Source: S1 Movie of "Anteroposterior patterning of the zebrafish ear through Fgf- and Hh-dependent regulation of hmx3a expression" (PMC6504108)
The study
The authors alter Fgf and Hedgehog signalling in zebrafish embryos, follow gene expression along the anteroposterior axis of the developing ear, and build a mathematical model of its patterning.

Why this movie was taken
To view Fgf activity in and around the early ear region, as background for the model. It shows one representative, otherwise unmanipulated Tg(dusp6:d2EGFP) embryo. The transgene makes a destabilised GFP, an indirect readout of Fgf activity (greyscale, brighter means more reporter). Light-sheet imaging, dorsal view of the hindbrain and otic region, single panel. Each frame is an average intensity projection of 20 z-slices encompassing the otic region. Frames are 5 min apart for 4 h, from the 8-somite to the 16-somite stage; printed clock 00:00 to 04:00 (h:min). Drift was corrected manually. The caption puts anterior to the top left; the frames look rotated, so anterior may be nearer the left. Structures are not labelled. Scale bar 50 µm.

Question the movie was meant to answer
Where is the Fgf reporter signal in the hindbrain and otic region, and does its level or distribution change over these hours?

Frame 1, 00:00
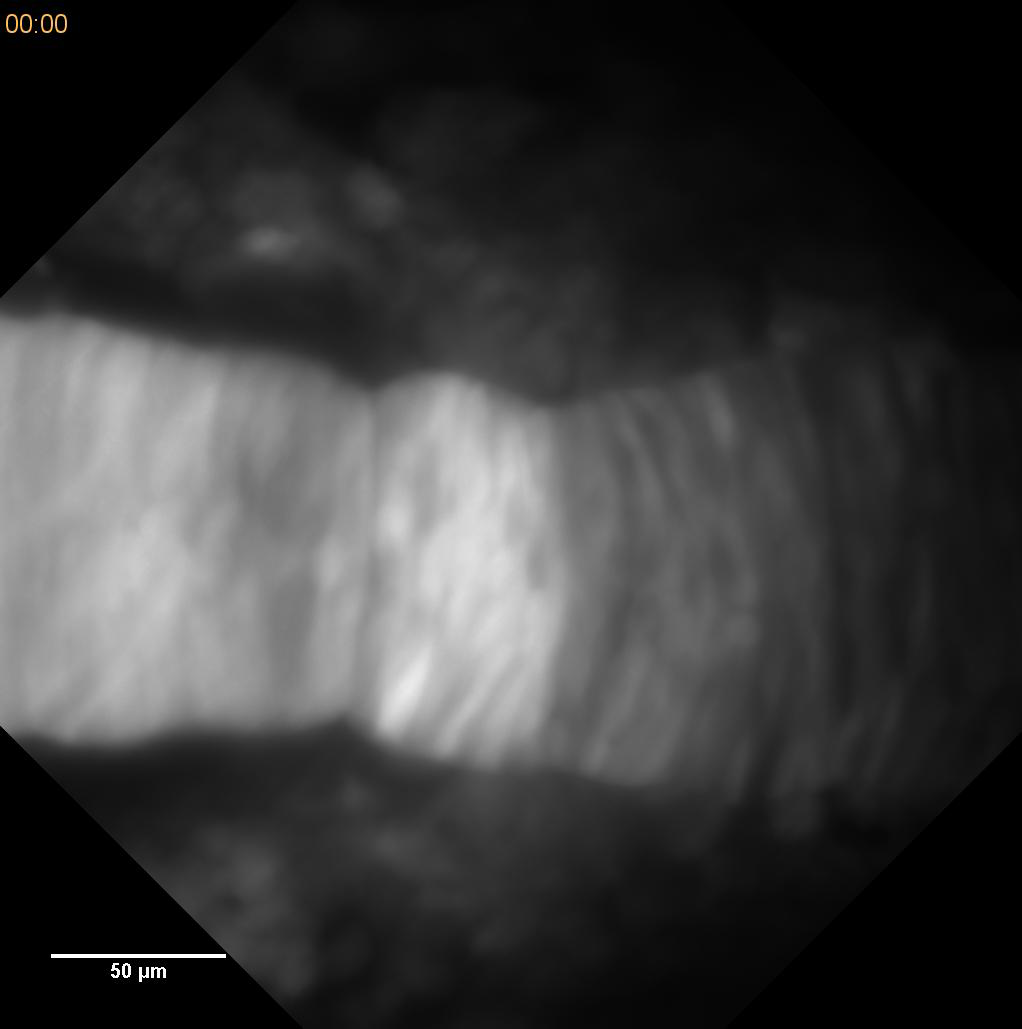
This is the hindbrain neural keel, seen from above and flanked by the ectoderm that forms the ears. Its neuroepithelial cells appear as elongated streaks running across the axis. In zebrafish generally, rhombomere 4 (r4) secretes Fgf3 and Fgf8, which help induce the otic placodes beside r4-r6 and later promote anterior ear identity, while Hedgehog promotes posterior identity. Fgf receptors act through Ras-ERK to switch on dusp6, whose product, an ERK phosphatase, damps the pathway. The d2EGFP reporter therefore marks cells that are responding to Fgf rather than those making it, and because the protein must mature and decay, it reports their recent history. No perturbation is applied; the movie asks where this response lies and whether it shifts.

At 8 somites, the response is already strongly regionalised. The brightest cells fill one segment about 50 µm long, probably r4, set off by indentations and a sharp posterior edge. Taking anterior as left, hindbrain cells ahead of it are also strongly positive, with a dimmer stretch just before the segment, while reporter falls off posteriorly through presumptive r5-r6. Lateral tissue, including the presumptive otic region, has only weak, patchy signal and no distinct placode outline. Averaging through 20 slices may understate thin responding layers there.

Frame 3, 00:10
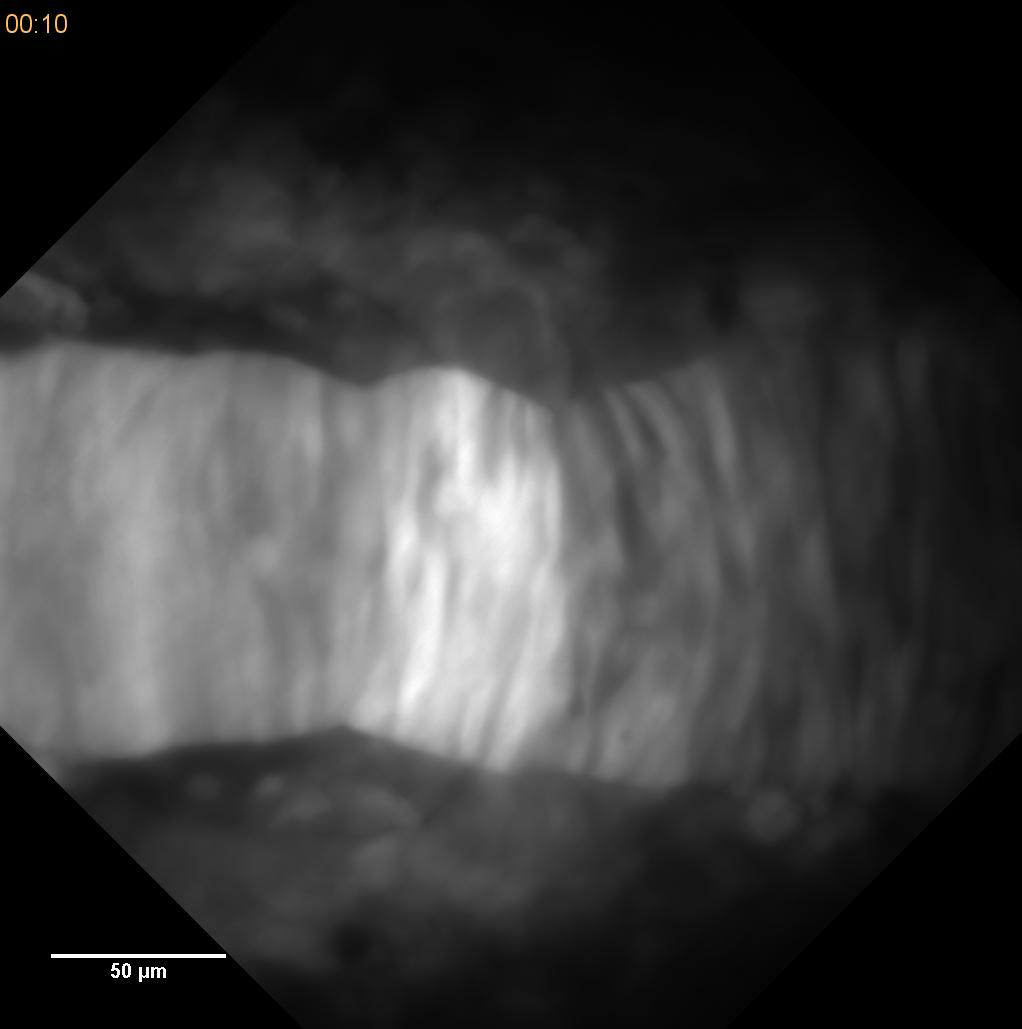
The Fgf-response pattern keeps its plan, with r4 as its peak, but the contrast along the hindbrain increases. Reporter in the presumptive r4 cells looks stronger, while the cells ahead of them look dimmer apart from a faint transverse band; r4's sharp posterior edge and the decline through r5-r6 stay put. Much of the anterior dimming appears within the first 5 min. That is probably too fast for falling Fgf signalling alone, because d2EGFP typically has a half-life of around 2 h, so a small change in the depth or tilt sampled by the slices is a likely contributor. Continued accumulation in r4 is possible but needs a longer trend.

Beside r4 and just behind it, weakly positive lateral tissue now shows rounded contours, clearest on one side. This may be presumptive otic ectoderm responding to hindbrain Fgf, although neighbouring mesenchyme could also contribute, and it remains far dimmer than r4.

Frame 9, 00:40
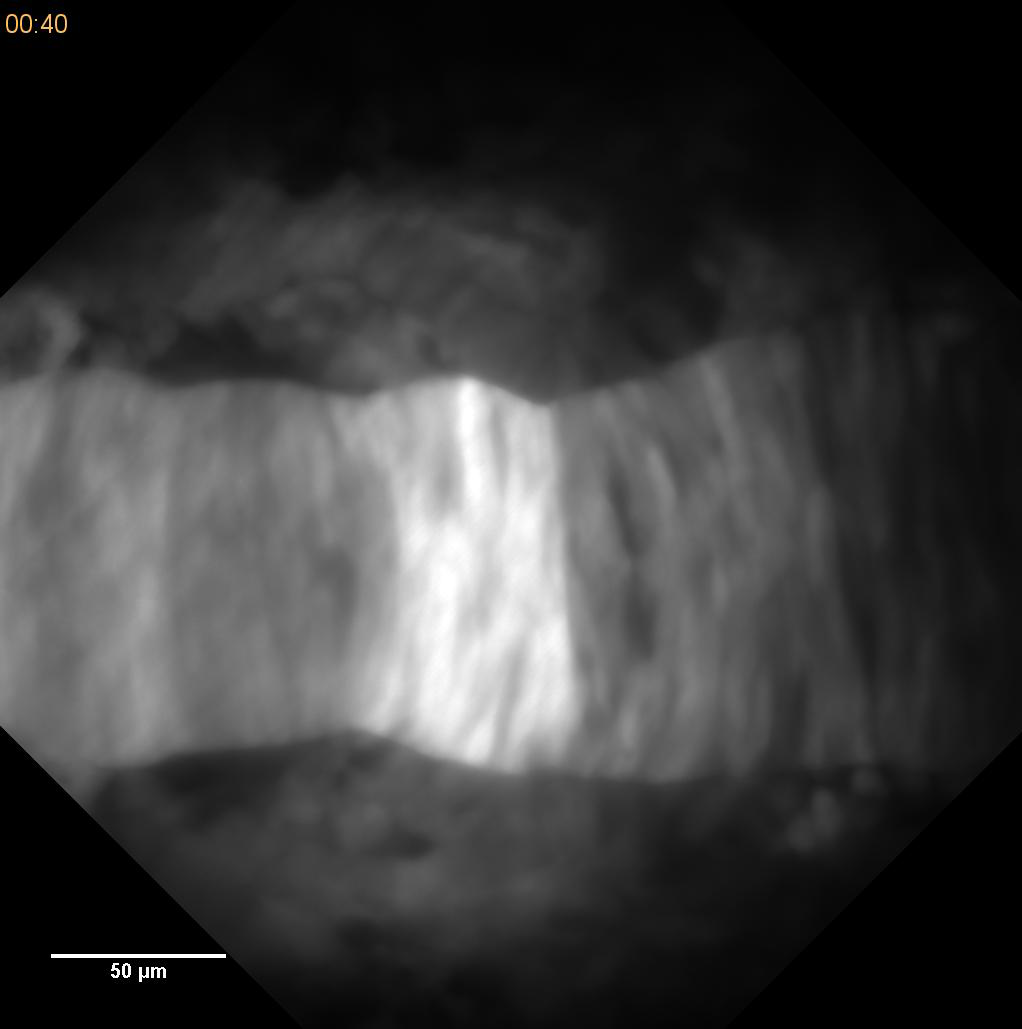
The Fgf response in the hindbrain is resolving into clearer segmental domains. Presumptive r4 cells become about 7% brighter and more uniform, as dim gaps between bright streaks fill in. Because this builds over successive frames, continued reporter accumulation in r4 now looks more likely, consistent with sustained Fgf signalling there. Their anterior border stands out better, mainly because the cells in front of it fade; the step itself remains more gradual than the posterior one.

Ahead of r4, reporter keeps dimming, leaving a weak stretch of about 65 µm, slightly longer than r4, before a brighter, more anterior domain. In zebrafish at 14 hpf r3 is likewise slightly longer than r4 (about 42 and 34 µm; PMC8259987), so this stretch is probably r3 alone. It loses about 15% in 30 min, close to what d2EGFP with its 2 h half-life (PMC1904198) would lose without replacement, so Fgf input there has probably weakened. Behind r4, moderate signal persists through presumptive r5-r6, with a slight gain. Cell sorting can sharpen rhombomere borders, but no sorting is resolved here.

Lateral tissue beside r4 brightens slightly at first, then levels off, without a definite otic outline.

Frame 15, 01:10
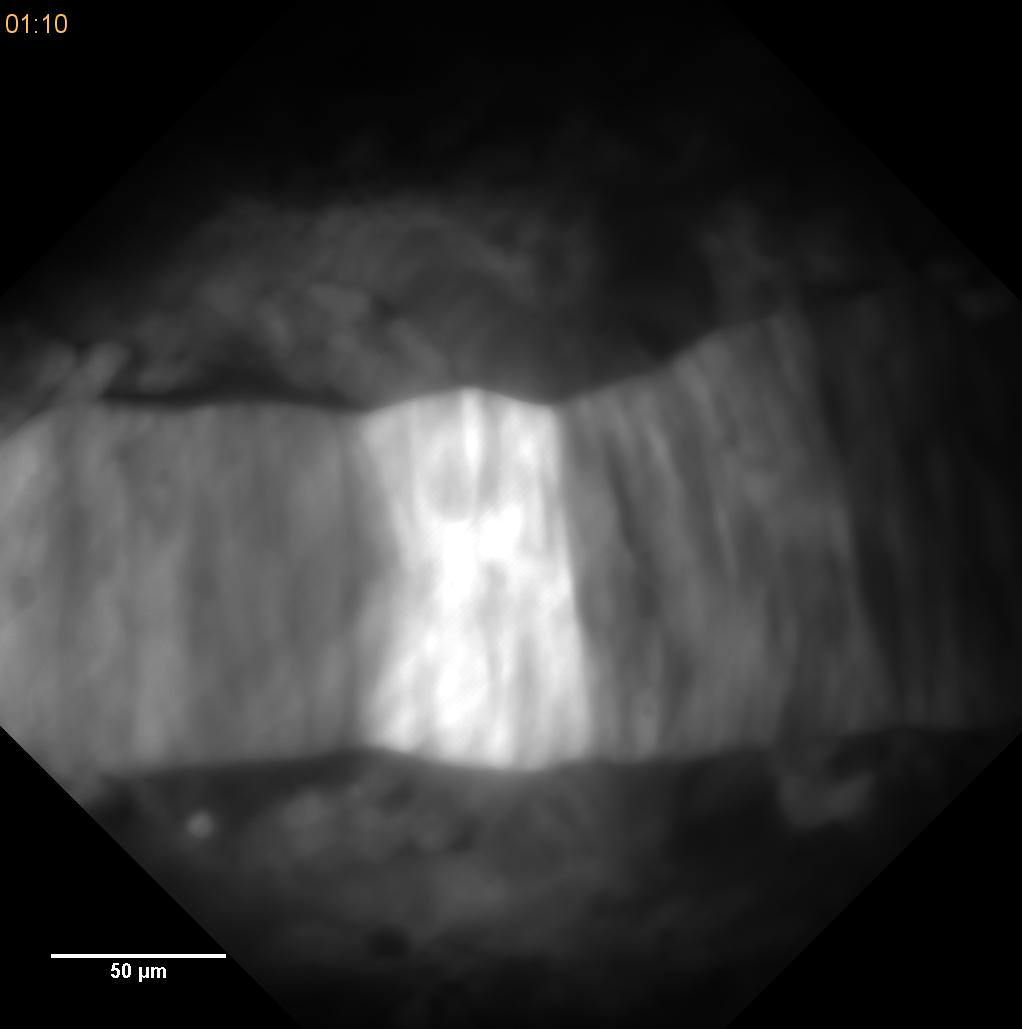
The Fgf response is consolidating into a more sharply bounded r4 domain. Patchy cells along r4's anterior margin, especially toward one side, fill in with reporter, leaving a straighter border across most of the keel. Its sharp posterior edge persists. This gradual filling fits continued d2EGFP production under sustained Fgf input, with local cell rearrangement as a possible contributor. Toward the end, r4's signal is strongest near the midline; averaging through depth leaves it unclear whether those cells respond more or simply overlap there.

Presumptive r3 loses about another tenth of its reporter, more slowly over the last 20 min, so production there may not have stopped. Directly behind r4, presumptive r5 also begins to fade, by about 12%, while r6 holds its level; r5 cells may be receiving less Fgf than before.

Beside r4-r5, lateral tissue shows faint curved contours on one side and a fan of streaks on the other. These could be placodal cells organising into an epithelium, but their reporter remains weak and slips by almost a tenth on both sides.

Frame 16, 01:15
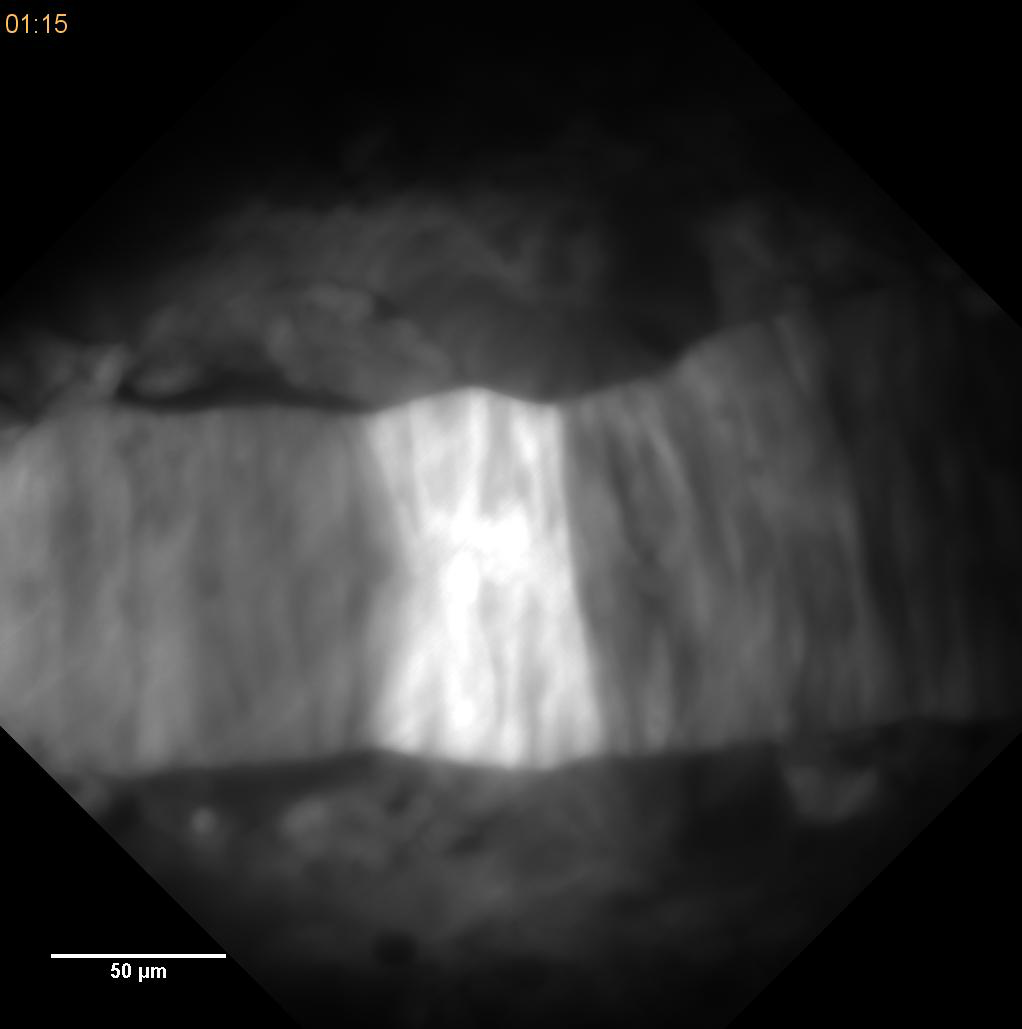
The segmental Fgf response is essentially steady over these 5 min, while cells inside r4 rearrange. The reporter-rich domain keeps its borders, and r3 and r5-r6 hold their lower levels, as expected if the reporter's slow turnover outlasts quick cell movements.

Within r4, a rounded, dimmer patch on one side of the midline gives way to elongated streaks, and the brightest midline material regroups into a transverse cluster with an oval, roughly cell-sized body beside it. In the zebrafish neural keel, cells interdigitate across the midline and round up there to divide. Either could explain this change, but no division is resolved, and a slight shift in the depth sampled could contribute.

Beside r4, the faint fan of streaks is less distinct, weakening my suggestion that it was organising placode; lateral reporter still shows no clear rise.

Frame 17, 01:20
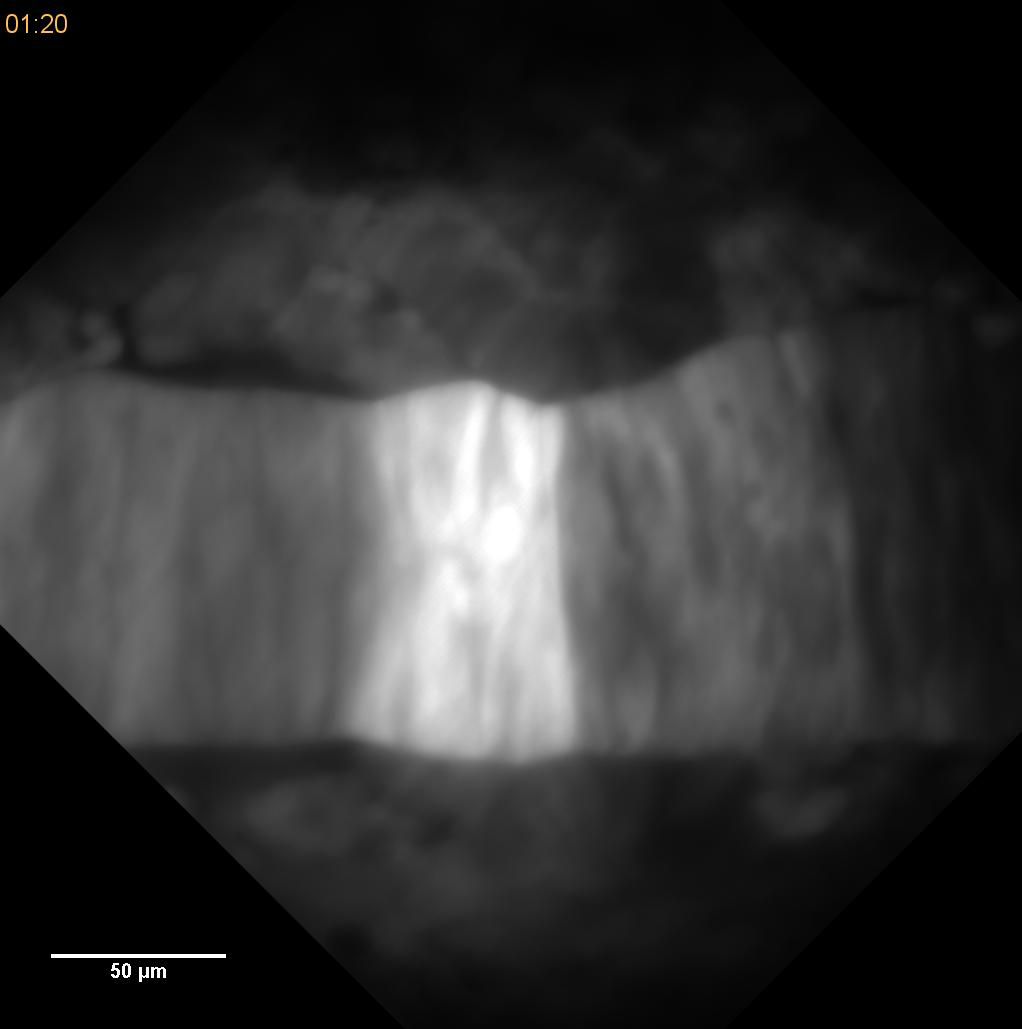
The Fgf response keeps its segmental plan, while r4's midline cells change arrangement again. The transverse cluster is gone, leaving one intensely reporter-positive oval body, about 11 by 16 µm, near r4's posterior edge and some 10 µm from the midline. That fits a single neuroepithelial cell rounding up to divide, since its existing reporter would be packed into a compact body without any new Fgf input. No division plane or daughter pair is visible, so mitosis remains a guess, and overlapping cells could look similar.

Cells across presumptive r3 and the more anterior hindbrain look dimmer by a fifth to a quarter, as do much of r4 around the oval body and the lateral tissue on one side. A shift in sampled tissue is the likelier cause, because the field was repositioned between these frames and 5 min is short for d2EGFP decay. Presumptive r5-r6 cells hold their intermediate level and clear posterior limit. Lateral tissue on the other side keeps faint curved outlines beside r4 without a reporter rise.

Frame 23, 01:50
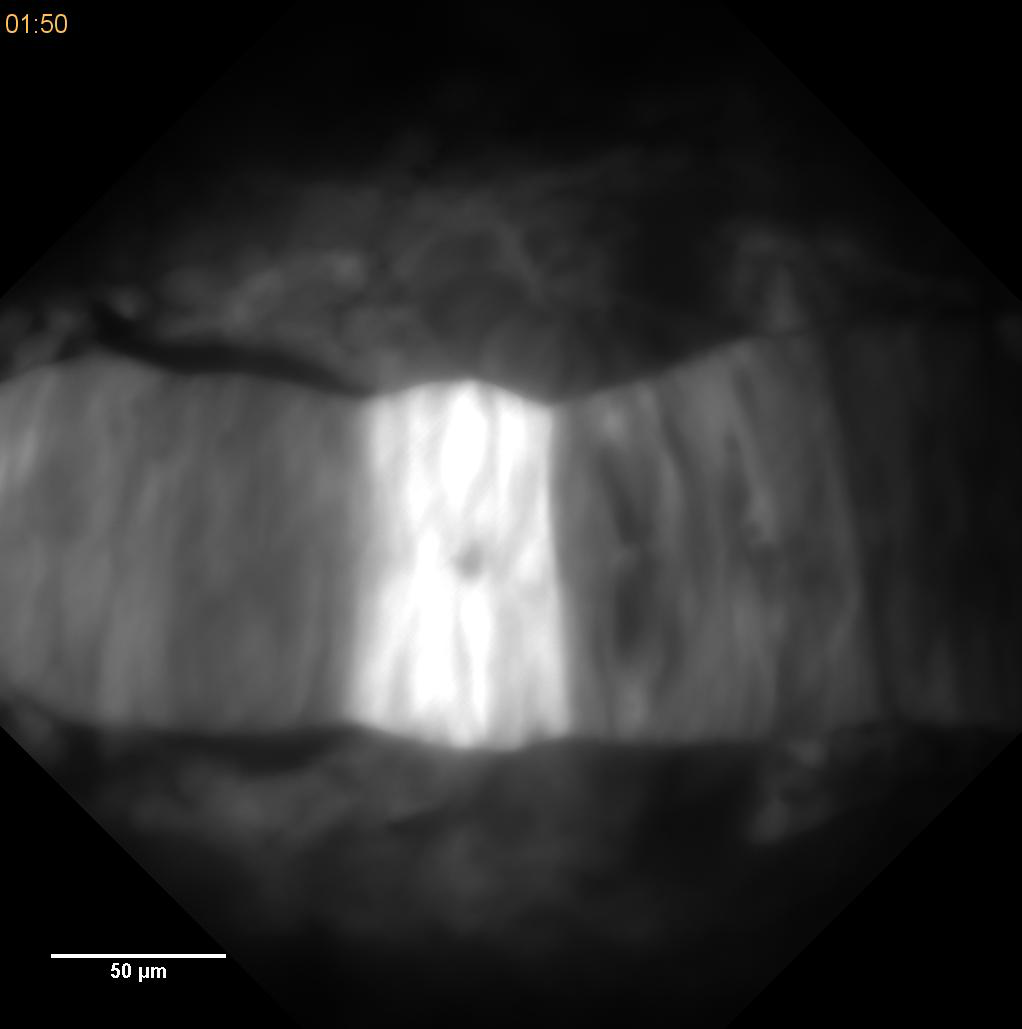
Presumptive r4 cells regain their peak Fgf response and pass it slightly. Reporter recovers in one step at 01:30 in r4 and the anterior hindbrain alike, supporting a sampling shift as the cause of the dip at 01:20-01:25. After that r4 gains slowly, until about a sixth of its area reaches the display's ceiling; this fits continued d2EGFP production under sustained Fgf input. r4's anterior edge straightens near the midline, and the segment grows slightly longer, from about 54 to 58 µm, as the keel narrows, suggesting convergence and extension. Meanwhile r3 keeps fading at close to the rate of d2EGFP decay.

At 01:25 a two-lobed bright body about 15 µm across lies just beyond the midline from the earlier oval, and by 01:30-01:35 two bright bodies sit side by side there. They could be daughters, but they may be different cells, and no cleavage is resolved. A dim spot beside them, clear by 01:30, then persists at r4's midline: a reporter-poor rounded cell or a small gap.

Behind r4, dark elongated patches become clearer as r5 loses about a tenth of its reporter, while r6 holds and keeps its posterior limit. Curved lateral outlines beside r4 persist, possibly otic placode, without a lasting rise in reporter.

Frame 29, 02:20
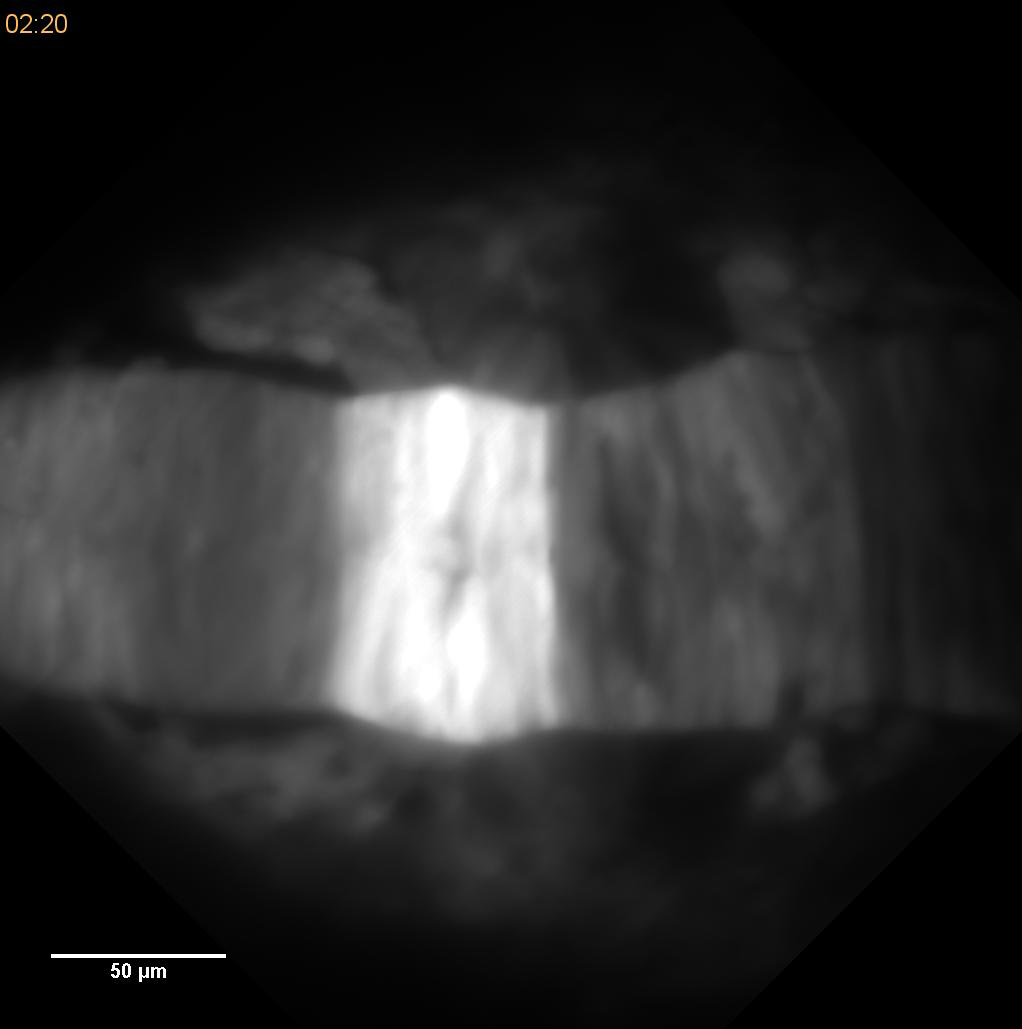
Presumptive r4 now holds a high, nearly level Fgf response rather than still climbing. Its cells remain far brighter than their neighbours, but after about 02:00 more grey streaks show between the saturated ones, suggesting that d2EGFP production and decay are near balance, although display saturation hides changes in the brightest cells. Its borders steepen on both faces, consistent with cells at r4's edges resolving into high or low reporter states, probably helped by local sorting. The segment reaches about 60 µm long while the keel beside it narrows to about 100 µm, as converging, extending tissue would. Presumptive r3 and r5 each lose another eighth of their reporter, while r6 holds, so the flanks of r4 keep losing Fgf response.

The dim midline spot becomes an irregular cleft where streaks from both sides converge, fitting neuroepithelial cells meeting at a forming midline better than one persistent rounded cell.

Laterally, weakly positive cells beside r3-r4 gather into a compact, clearer-edged patch on one side, with smaller patches beside r6. These could be neural crest streams flanking the ear region; trigeminal ganglion cells, which carry this reporter from about 10 somites (PMC1904198), are another candidate for the anterior patch. The curved outlines between them fade and tissue beside r4 dims by about 15% on both sides, weakening my placode reading.

